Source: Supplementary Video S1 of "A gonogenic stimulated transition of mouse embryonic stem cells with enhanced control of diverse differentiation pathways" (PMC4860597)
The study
The authors treat male mouse ES cells with chemicals (RG108, a DNA methyltransferase inhibitor; Ex527, a Sirt1 inhibitor; then also tBHQ, an Nrf2 activator, with LIF and beta-mercaptoethanol removed) to make what they call GoST cells. They characterise these cells and test how they differentiate compared with untreated ES cells.

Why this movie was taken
It belongs to the cardiogenic differentiation test. GoST cells were cultured with 0.1 µM Icariin, a chemical inducer of cardiogenic differentiation, in a protocol lasting 12 days; the exact day of filming is not stated. Single panel, live cells, 10x phase contrast with 1.5x optical zoom, greyscale, no fluorescent marker. Field about 267.5 µm wide; scale bar 50 µm. Acquired at 24 ms per frame and shown in real time; the printed clock runs from 0.000 to 11.952 s. The file may have been resampled, so a few frames may repeat.

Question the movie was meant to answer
Do the cells in this culture show any movement over these seconds, and if so, where, of what kind and with what timing?

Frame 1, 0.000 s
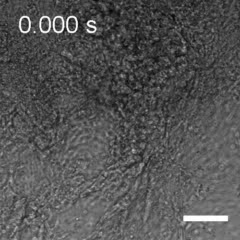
This culture is a mixed, layered tissue grown from chemically treated mouse ES cells (GoST cells) under Icariin, and the test is whether any of it has become working heart muscle. Cells have piled into a dense, granular mass across the upper and central field, where overlapping layers scatter light and hide individual borders. From its lower edge, strands of elongated cells or processes converge and fan out over thinner, smoother areas, which are probably flat, well-spread cells or bare dish. Such strands suggest the tissue is anchored and perhaps under tension, but fibroblast-like cells could form them too, so shape alone does not identify cardiomyocytes.

In other ES-derived cultures, immature cardiomyocytes beat on their own: spontaneous depolarisation lets calcium in, the sarcoplasmic reticulum releases more, myosin pulls on actin and the sarcomeres shorten, then calcium is pumped away and the cell relaxes. Gap junctions can pass the excitation on, so neighbours twitch together and passively drag cells attached to them. The file shows a new view every 24-48 ms, fast enough to separate such twitches from crawling, which takes minutes, or from drift, which would shift everything equally.

At 0 s a single frame gives only the starting architecture; whether the cells are at rest, between beats or already contracting is still unknown.

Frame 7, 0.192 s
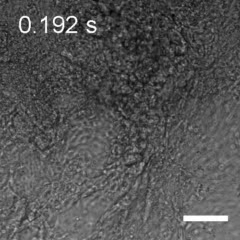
Part of this tissue is moving actively, and the movement passes from one group of cells to the next. The long strand beneath the smooth patch changes along its whole length, out to the cells at its far end, and its junction with the dense mass rearranges most clearly between about 0.02 and 0.1 s. The middle of the mass starts to shift by about 0.04-0.07 s and its upper part only at about 0.08 s. By 0.192 s the far strand cells are already moving back, while the junction and the mass are still displaced.

The cells to the left, including the angular cluster beside the smooth patch, hold their places to within a fraction of a micrometre, so stage drift is unlikely and crawling is far too slow. Some of the altered graininess is probably cells passing through focus.

Myosin-driven twitching of immature cardiomyocytes is the probable cause. The strand is displaced before most of the mass, so it is probably not just a rope pulled by the mass; some of its own cells may contract. One movement shows neither rhythm nor cell identity, and the tissue may already have been within a beat at 0 s.

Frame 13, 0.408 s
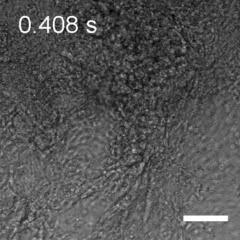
The same part of the tissue is now returning, more gently than it moved in the first 0.1 s. At the junction and the neck of the dense mass, cells slide back by about 1-1.5 µm, and the upper mass returns by about 1 µm, mostly before 0.3 s. The dark wedge of cells at the junction thins, and a bright granule above it becomes distinct again by about 0.24 s. The far end of the long strand moves only about 0.4 µm, because most of its return came before 0.192 s. The bright body in the left part of the sheet and the angular cluster beside the smooth patch stay put, again arguing against stage drift.

In cardiomyocytes generally, shortening is quick and relaxation slower, as calcium is pumped back into the sarcoplasmic reticulum or out of the cell and cross-bridges detach. This gentler phase fits such a relaxation, with stretched neighbours recoiling; since the strand recovered ahead of the mass, relaxation seems to follow the same order as the stroke. No second abrupt jerk appears by 0.408 s, so rhythm remains untested.

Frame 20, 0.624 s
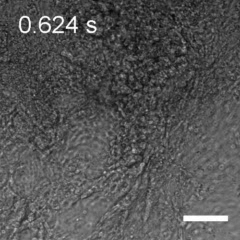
The tissue has become almost still, so the movement that began before 0.1 s has largely run its course and no second twitch follows by 0.624 s. The granules of the dense mass, the bright body beside it and the angular cluster keep their positions. At the strand junction, the cell outlines differ only slightly from 0.408 s, little more than the flicker between neighbouring frames.

A fast movement, a gentler phase and then quiet would fit a single beat ending in rest. In beating cardiomyocytes generally, cytosolic calcium is low at this stage, few cross-bridges pull, and pacemaking currents slowly bring the membrane back toward threshold. The present shape is therefore probably the relaxed one, and a better reference than the 0 s view. Stillness alone cannot exclude a held contraction, though. A later jerk in the same cells that returns to this shape would support beating; without one, this remains a single unexplained movement.

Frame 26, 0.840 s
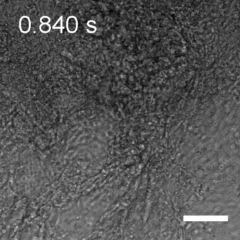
The quiet tissue abruptly moves again, and the cells respond in a set order. Those along the long strand beneath the smooth patch, out to its far end, start at about 0.72-0.74 s. The junction follows at about 0.77-0.8 s and the middle of the dense mass at about 0.82 s; the top of the mass is still at rest at 0.84 s. By then the far strand cells have moved about 3 µm toward the junction, while the neck and middle of the mass have moved about 1-2 µm the other way, also toward the junction. The bright granule above the junction fades as another brightens nearby, so focus or tilt is changing too. The bright body in the sheet stays put, so this is not stage drift.

Such a sudden start from stillness favours active shortening, and makes a held contraction during the pause less likely. Tissue drawn in from both sides suggests that cells around the strand and junction shorten first and pull on the mass. Probably a pacemaking cell at or beyond the far strand reached threshold and excitation is spreading toward the mass, although passive pulling could add to the delay.

The mass starts this stroke about 0.8 s after it started the first one, a plausible beat interval that needs repeats.

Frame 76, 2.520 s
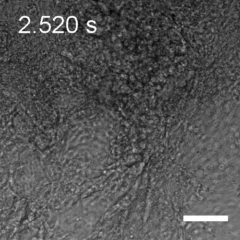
The tissue now shows a repeating cycle, the test a single twitch could not meet, so spontaneous beating becomes the best explanation. The beat seen at 0.840 s ends in rest, and new strokes start in the long strand at about 1.49 and 2.26 s, each reaching the upper mass roughly 0.13 s later. The junction is displaced at 1.680 s, largely back by about 1.78 s and nearly unchanged from about 1.97 to 2.21 s. It is displaced again by 2.304 s, and at 2.520 s it is most of the way back, with cells within about 1 µm of their resting places. The sheet's bright body and the angular cluster stay put.

Both intervals are about 0.77 s, or 78 beats per minute. The constant order, strand first and upper mass last, suggests that one source near or beyond the far strand drives each beat and that excitation travels through coupled cells. Calcium release then drives shortening, and calcium removal plus elastic recoil restores the shape.

Cardiomyocytes fit this best; skeletal-type muscle cells can also twitch, and neither calcium nor sarcomeres are visible.

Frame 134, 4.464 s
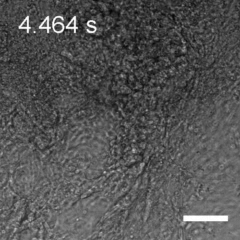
The tissue keeps beating, and the phases within a beat separate more clearly. After the 2.26 s beat settles, strokes start in the long strand at about 3.05 and 3.90 s. In the second, the junction moves almost with the strand, the middle of the mass follows by about 3.97 s and its upper part by about 4.01 s. The strand and junction are near their greatest displacement at about 3.94-4.06 s, and by about 4.15-4.25 s both have largely returned, so the sharp change near 4.1 s is relaxation rather than a new stroke. At 4.464 s every region lies within about 0.1 µm of its place one cycle earlier.

The intervals are about 0.79 and 0.85 s; four beats since 0.72 s average 0.80 s, or 75 per minute. Each region rises within about 0.1 s and takes somewhat longer to return, which fits calcium release outpacing calcium removal and cross-bridge detachment.

The beat spans the strand and the full height of the dense mass, probably through gap-junction coupling, though passive dragging could contribute. The sheet's bright body stays put, and no lasting remodelling is evident.

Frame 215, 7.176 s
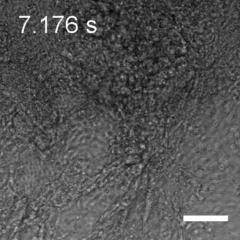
The tissue is in the early part of another beat, the fourth to start since 4.464 s, and its cells repeat much the same stroke. Earlier strokes start in the long strand at about 4.68, 5.46 and 6.24 s; the last leaves the junction displaced at 6.336 s and largely recovered by 6.552-6.648 s. After a pause, the strand starts again at about 7.05 s and the junction by 7.08 s. At 7.176 s the far strand cells have moved about 2.4 µm toward the junction and the middle of the mass about 1.8 µm down toward it, while the top of the mass has only begun to move. The same granule above the junction fades and a neighbour brightens, as at 0.840 s, so cells also tilt or change focus the same way each time.

The pause is probably diastole: myosin pulls little while pacemaking cells drift back to threshold. The intervals are about 0.78, 0.78, 0.78 and 0.81 s since the 3.90 s stroke, and eight beats since 0.72 s average 0.79 s, or 76 per minute.

The bright body in the sheet stays put, so movement remains regional, though still cells may simply be non-contractile.

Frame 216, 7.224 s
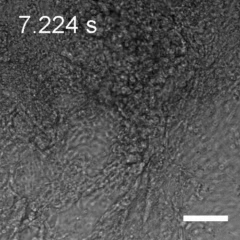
The beat that began near 7.05 s is passing from the strand into the dense mass within this 48 ms step. The far strand cells have already started back, by about 1.1 µm, while the neck of the mass reverses and moves about 2.5 µm up, away from the junction. The top of the mass moves about 1 µm downward, so tissue now closes in on the middle of the mass from both sides. The strand cells are therefore probably relaxing as cells within the mass shorten. A mass dragged only from the junction would not pull the neck back against the earlier movement, so the mass probably holds contracting cells of its own.

The granule that had brightened above the junction fades again, probably by passing through focus. The sheet's bright body stays put.

Strands of murine ES-derived cardiomyocytes conduct at about 5.5 cm/s when paced (PMC4585316), which would cross 100 µm in about 2 ms. Movement here takes roughly 0.1 s to climb from the junction to the top of the mass, some 170 µm, so spread looks much slower. Weak coupling between patches of muscle is one explanation; slow force development and mechanical stretch could also delay visible movement, and no electrical signal was recorded.

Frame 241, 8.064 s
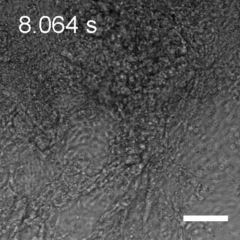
The tissue has finished one beat, rested and begun the next, so recovery is complete enough each time for the same cells to contract again. The junction is mostly back by about 7.35-7.4 s and nearly settled well before 7.9 s, as expected if calcium is cleared and stretched cells recoil. The long strand then starts at about 7.94 s, the junction by 7.96-7.99 s and the middle of the mass at about 8.03 s. At 8.064 s the far strand cells have moved about 2.6 µm toward the junction and the middle of the mass about 1.7 µm toward it, while the top has only just begun. These displacements closely match those at 7.176 s, so the stroke is repeatable in size and order.

This interval, about 0.89 s, is the longest so far, against 0.77-0.85 s earlier, although a few nearly repeated frames in the pause make a single interval less certain. Nine intervals since 0.72 s average 0.80 s, or 75 beats per minute. A source that varies a little from beat to beat is normal for spontaneously firing cells, and the unchanged strand-to-mass order suggests that it stays in the same place.

The sheet and its bright body remain almost still, so force remains regional.

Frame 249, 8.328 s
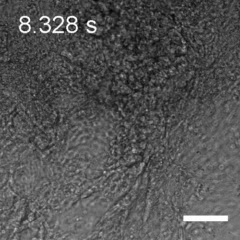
The tissue carries this beat through the mass and relaxes almost fully. Far strand cells pass their greatest displacement by about 8.06 s and return first. The junction and neck reverse and move about 2-3 µm up toward the mass by about 8.1-8.13 s, and the top of the mass is most displaced at about 8.12-8.16 s. Greatest shortening therefore comes roughly 0.1 s after onset in the strand and 0.2 s in the upper mass, when cytosolic calcium and cross-bridge number should be high in each region.

The granule above the junction is distinct again by about 8.23 s, and by 8.328 s the strand, junction and mass lie within about 0.3 µm of their resting places. Most relaxation thus takes about 0.1-0.2 s, faster than the pause that follows but slower than the first jump of the stroke.

The stroke reaches the top of the mass, with tissue closing in from above and below, so contractile cells probably lie inside the mass as well as along the strand; stretch from neighbours could still account for part of it. The sheet's bright body stays fixed, confirming that the force remains regional.

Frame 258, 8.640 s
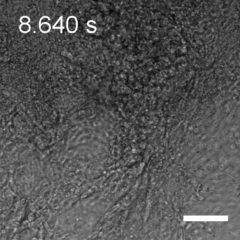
The tissue finishes the last, slow part of this beat and settles into rest, with no new twitch by 8.640 s. The strand, junction and dense mass creep back by only about 0.1-0.2 µm, and the sheet's bright body does not move. The granule above the junction, already distinct at 8.328 s, brightens only slightly as the cells settle into their resting plane.

Most of the recoil was therefore over by 8.328 s, about 0.4 s after onset, and what remains is a small, gradual return. In beating cardiomyocytes generally, this is when calcium pumps finish lowering cytosolic calcium and the last cross-bridges detach, while pacemaking currents bring the membrane back toward threshold.

The converging strands still look dark and sharp in this quiet state, so that appearance is their resting form and not a sign of tension. At the mean pace, the next beat should start near 8.75 s.

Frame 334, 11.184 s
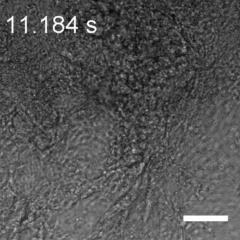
The tissue keeps beating without visible fatigue or remodelling. Three beats start in this interval, in the long strand at about 8.78, 9.61 and 10.42 s, each in the same strand-to-mass order. In the last, the strand and junction are displaced by about 10.47 s and the mass by about 10.5-10.55 s; the granule above the junction is clear again by about 10.74 s. At 11.184 s the cells are late in the pause, and strand, junction, mass and sheet all lie within about 0.1 µm of their places at 8.640 s.

The intervals since the long 0.89 s one are about 0.84, 0.83 and 0.81 s, so the tissue beats slightly slower than its usual 0.77-0.79 s near the start and is drifting back. Twelve intervals since 0.72 s average 0.81 s, about 74 beats per minute. Full recovery suggests that calcium cycling and ATP supply keep up, with elastic recoil probably helping to restore length.

The sheet around the bright body stays still during these strokes too, so contraction remains regional. Cardiomyocytes remain the best explanation, but beating alone does not prove their identity or that Icariin induced them.

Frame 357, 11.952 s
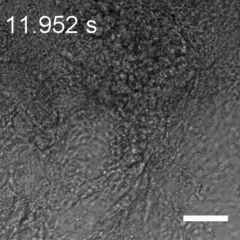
The tissue completes one more beat and ends the recording at rest, still contracting and relaxing without visible fatigue. The long strand starts at about 11.21 s and the junction by 11.23-11.25 s, the middle of the mass follows at about 11.29 s and its top at about 11.32 s. The strand recovers first, the granule above the junction is distinct again by about 11.45-11.5 s, and the mass settles soon after. Little changes afterwards, probably because calcium has been cleared and stretched cells have recoiled. The 11.952 s form matches 11.184 s, about one cycle earlier, to within about 0.1 µm.

This interval is about 0.79 s, back to the early pace. Thirteen intervals since 0.72 s average 0.81 s (about 74 per minute) and range from 0.77 to 0.89 s, so the slower spell was brief and not a steady decline.

The sheet's bright body stays put. The culture therefore shows regional, rhythmic contraction that runs from strand to mass, best explained by coupled cardiomyocytes, although sarcomere or calcium imaging would be needed to confirm this.

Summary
This GoST-derived culture contains a region that contracts and relaxes by itself, best explained by coupled immature cardiomyocytes. A beat is already under way at 0 s, and 14 more start in the long strand at about 0.72, 1.49, 2.26, 3.05, 3.90, 4.68, 5.46, 6.24, 7.05, 7.94, 8.78, 9.61, 10.42 and 11.21 s. Each follows the same order: the strand beneath the smooth patch moves first, then the junction, then the dense mass from its lower to its upper part about 0.13 s later. Displacements are about 3-4 µm in the strand and 1-3 µm in the junction and mass. The strand also recovers first. Most recovery is over about 0.3-0.4 s after onset, and the tissue rests in the same form, to about 0.1 µm, at 8.640, 11.184 and 11.952 s.

In mouse ES-derived cardiomyocytes, spontaneous beating depends on L-type calcium channels and sodium-calcium exchange and is tuned by sarcoplasmic calcium release and the pacemaker current (PMC6042741); myosin then shortens sarcomeres, and calcium removal permits relaxation. Gap junctions probably carry excitation from strand to mass here, with elastic recoil helping to restore length. The mean interval is 0.81 s, about 74 beats per minute. No fatigue or lasting remodelling was visible. Calcium, voltage and sarcomeres were not imaged.

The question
Yes: cells move repeatedly along the long strand out to its far end, at its junction with the mass and through the full height of the dense mass. The sheet's bright body stays within about 0.1 µm and the strands fanning out below the junction move under about 0.5 µm. The movement is a fast stroke, a somewhat slower return and a pause, repeating every 0.77-0.89 s; a slower spell between about 7 and 10 s is followed by a return to the early pace. Presence, place, rhythm and order are clear. Single intervals are good to about one frame (34 ms) and a few nearly repeated frames add doubt, while focus changes blur the size of the stroke. The authors report such cells in isolated patches from day 8 and none in differentiated untreated ES cells, but no control movie is available here, so cardiomyocyte identity and the effects of the treatment or Icariin remain unproven by this movie.

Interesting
First, the contraction travels. It runs along the strand almost at once, then takes roughly 0.1 s to climb some 170 µm of mass, an apparent 1.5 mm/s, against about 5.5 cm/s measured electrically in paced strands of murine ES-derived cardiomyocytes (PMC4585316). I am confident of the order, not of its cause: poor coupling between muscle patches, slow force development or mechanical stretch could each contribute. Voltage or calcium imaging of the same field, with and without a gap-junction blocker, would separate them.

Second, the strand leads and so is probably not a passive tether. Its cells move toward the junction first, then the neck of the mass is pulled one way and back the other, as if strand and mass contract in turn. This is moderately likely, although a contracting neighbour outside the field could pull the strand's far end. Cutting the strand by laser, and staining for troponin T, connexin 43 and fibroblast proteins, would test it.

Third, beating is regional and slightly irregular. The still sheet may hold non-contractile cells, or muscle uncoupled from the pacemaker. The constant order suggests one dominant source at or beyond the far strand, with moderate confidence. A longer recording would show whether the brief slowing is ordinary variability, and blocking HCN channels (ivabradine) or ryanodine receptors would test the pacing mechanism.

